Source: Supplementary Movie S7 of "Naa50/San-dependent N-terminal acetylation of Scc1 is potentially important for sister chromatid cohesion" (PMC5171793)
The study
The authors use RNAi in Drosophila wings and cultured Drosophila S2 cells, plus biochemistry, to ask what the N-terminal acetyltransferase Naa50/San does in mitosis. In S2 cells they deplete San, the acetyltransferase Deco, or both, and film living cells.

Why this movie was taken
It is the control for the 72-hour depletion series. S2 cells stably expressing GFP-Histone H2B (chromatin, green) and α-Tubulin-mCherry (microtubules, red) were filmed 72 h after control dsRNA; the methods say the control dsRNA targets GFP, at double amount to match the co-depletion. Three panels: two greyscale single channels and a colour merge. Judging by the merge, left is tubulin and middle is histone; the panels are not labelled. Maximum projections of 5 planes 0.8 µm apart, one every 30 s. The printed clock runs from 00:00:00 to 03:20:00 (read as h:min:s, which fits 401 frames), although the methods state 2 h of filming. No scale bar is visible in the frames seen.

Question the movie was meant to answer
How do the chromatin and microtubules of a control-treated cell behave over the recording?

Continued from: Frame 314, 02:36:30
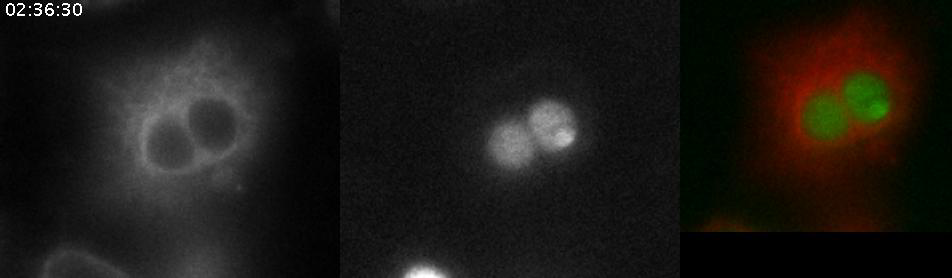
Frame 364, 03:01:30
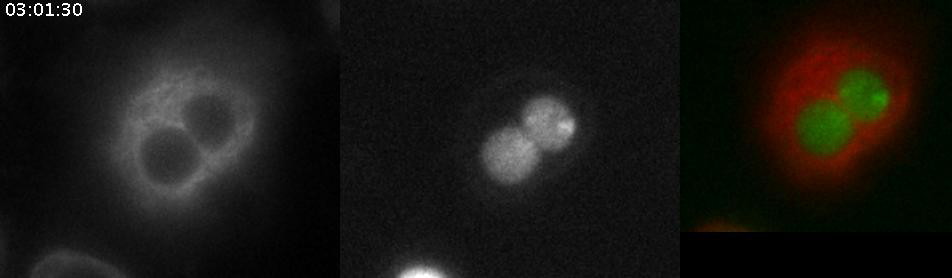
The cell keeps its two nuclei pressed together in interphase, about 2 h 15 min after anaphase began. The formerly dim nucleus widens further, mostly by 02:45:00, and its partner grows less. Some of this is probably the end of its return to focus, but continued import and chromatin decondensation could add real growth. The nuclei's centres end about 10–15% farther apart, much as expected if enlarging neighbours stay in contact.

The line joining them turns by nearly 20°, mostly by 02:42:30, and the heterochromatin patch turns with it, so the pair first moves as a unit. After 02:49:00 the patch travels some 15° more around its nuclear margin while the pair turns less. This suggests the nucleus itself also rotates modestly, perhaps driven by dynein.

A blunt protrusion beside the pair extends by 02:40:30–02:45:00 and is drawn in by 02:53:00, leaving a more compact, oval cell with microtubules spread around both nuclei. Only a thin tubulin layer separates them, without a midbody or boundary, so binucleation is likely but unproven. The neighbouring haze returns at 02:40:30 before clearing, so I called its departure too early.

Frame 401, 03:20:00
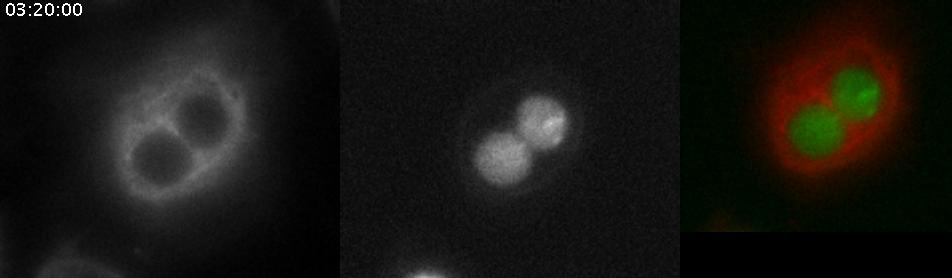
The cell ends the recording in interphase with its two nuclei still side by side, about 2 h 34 min after anaphase began. Their spacing and size barely change, so the earlier enlargement has levelled off. A small tubulin focus brightens in the notch between the nuclei around 03:04:30–03:07:30, then blends into a diffuse wedge. It could be a centrosome passing through focus, or microtubules crowded there. The cytoplasm gradually draws into a narrower oval around the pair.

The heterochromatin patch changes from a compact marginal spot into a streak reaching inward by 03:04:30, which persists beside a dark pocket. Nuclear tilting could expose it differently, though slow chromatin reorganisation is also possible.

No boundary or midbody appears, so binucleation remains likely but unproven. This control cell aligned its chromosomes and then separated its sisters nearly synchronously without a visible bridge, fitting cohesion held until anaphase. Its apparent cytokinesis failure is unexplained; baseline S2 errors or imaging stress are possible, and one cell cannot decide.

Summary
In mitosis, microtubules align sister chromatids while cohesin holds them together, until separase releases them; cytokinesis then divides the cytoplasm. This S2 cell starts with an intact nucleus that excludes tubulin. Tubulin enters the nucleus at about 00:04:30–00:06:00, and three microtubule foci reorganise into a bipolar spindle by 00:24:00. Stray chromosomes join the main mass by 00:37:00, leaving a compact metaphase plate that holds through 00:44:00. Sister masses part at 00:45:00–00:46:00, first moving mainly toward the poles, then increasingly by spindle elongation until about 00:53:30. They hold this spacing to 00:57:00 and then drift back. The chromatin rounds up, and both nuclei exclude tubulin by 01:01:00, so their envelopes have probably re-formed.

Cytokinesis does not visibly complete. The equator narrows to about 60% of its anaphase width by 01:10:00 and stalls, and the central spindle frays without forming a midbody. The cell spreads and remodels its lobes while the nuclei enlarge and move together, apart and together again. From 02:36:30 they lie almost touching within what looks like one cytoplasm, and they remain in interphase to 03:20:00. A blurred body carrying H2B and tubulin, probably a loosely attached cell, repeatedly passes one flank (clearly at 01:43:30–01:53:30 and 02:24:00–02:34:30), so haze there does not report this cell.

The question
The movie answers this clearly for chromosome behaviour, but only partly for the whole division. Chromatin condenses, congresses into one plate and splits nearly synchronously about 39 min after tubulin enters the nucleus (00:40:30–00:47:00). No bridge or fragment remains by 00:58:00. This fits cohesion lasting until anaphase, although individual sisters are unresolved. Microtubules form a bipolar spindle (00:24:00–00:40:30), a central spindle (00:49:00–00:54:30) and then an interphase network (01:04:30 onward). Completed cytokinesis is not seen: two nuclei appear to share one cytoplasm (02:36:30–03:20:00). One cell cannot establish normal timing or failure rate: a 96 h control cell in the same study takes only about 14 min from tubulin entry to anaphase. San's and Deco's roles need comparison across many cells in the depletion movies.

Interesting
1. The cell probably fails cytokinesis: its midzone frays from 01:04:30 and its shallow waist stalls by 01:10:00. Another control film pinches to a thin bridge within about 20 min of anaphase. In a screen in Drosophila cells, about 1% of controls were binucleate [PMC528723], so baseline error is possible, as are phototoxicity or dsRNA treatment. Binucleation is likely but unproven. A membrane marker with myosin or anillin imaging would test it, and comparing binucleation across filmed, unfilmed and untreated cells would separate the causes.

2. Three foci become two poles, and one pole stays loose until anaphase. This suggests clustering of extra centrosomes, with moderate confidence, and clustering could explain the long wait before anaphase. Centrosome markers would test their identity, and Ncd depletion would test whether clustering needs it. Their number could also be compared with mitotic duration and cytokinesis outcome.

3. The nuclei approach, separate by 01:24:00, then pair closely, while one heterochromatin patch shifts around its nuclear margin. This suggests shifting cytoskeletal forces and nuclear rotation. I am confident of the movement but not of its cause, because focus and cell shape also change, and nuclei in a 96 h control also come back together after a furrow forms. Volumetric imaging with envelope markers, plus acute dynein or actomyosin inhibition after anaphase, would help separate these.

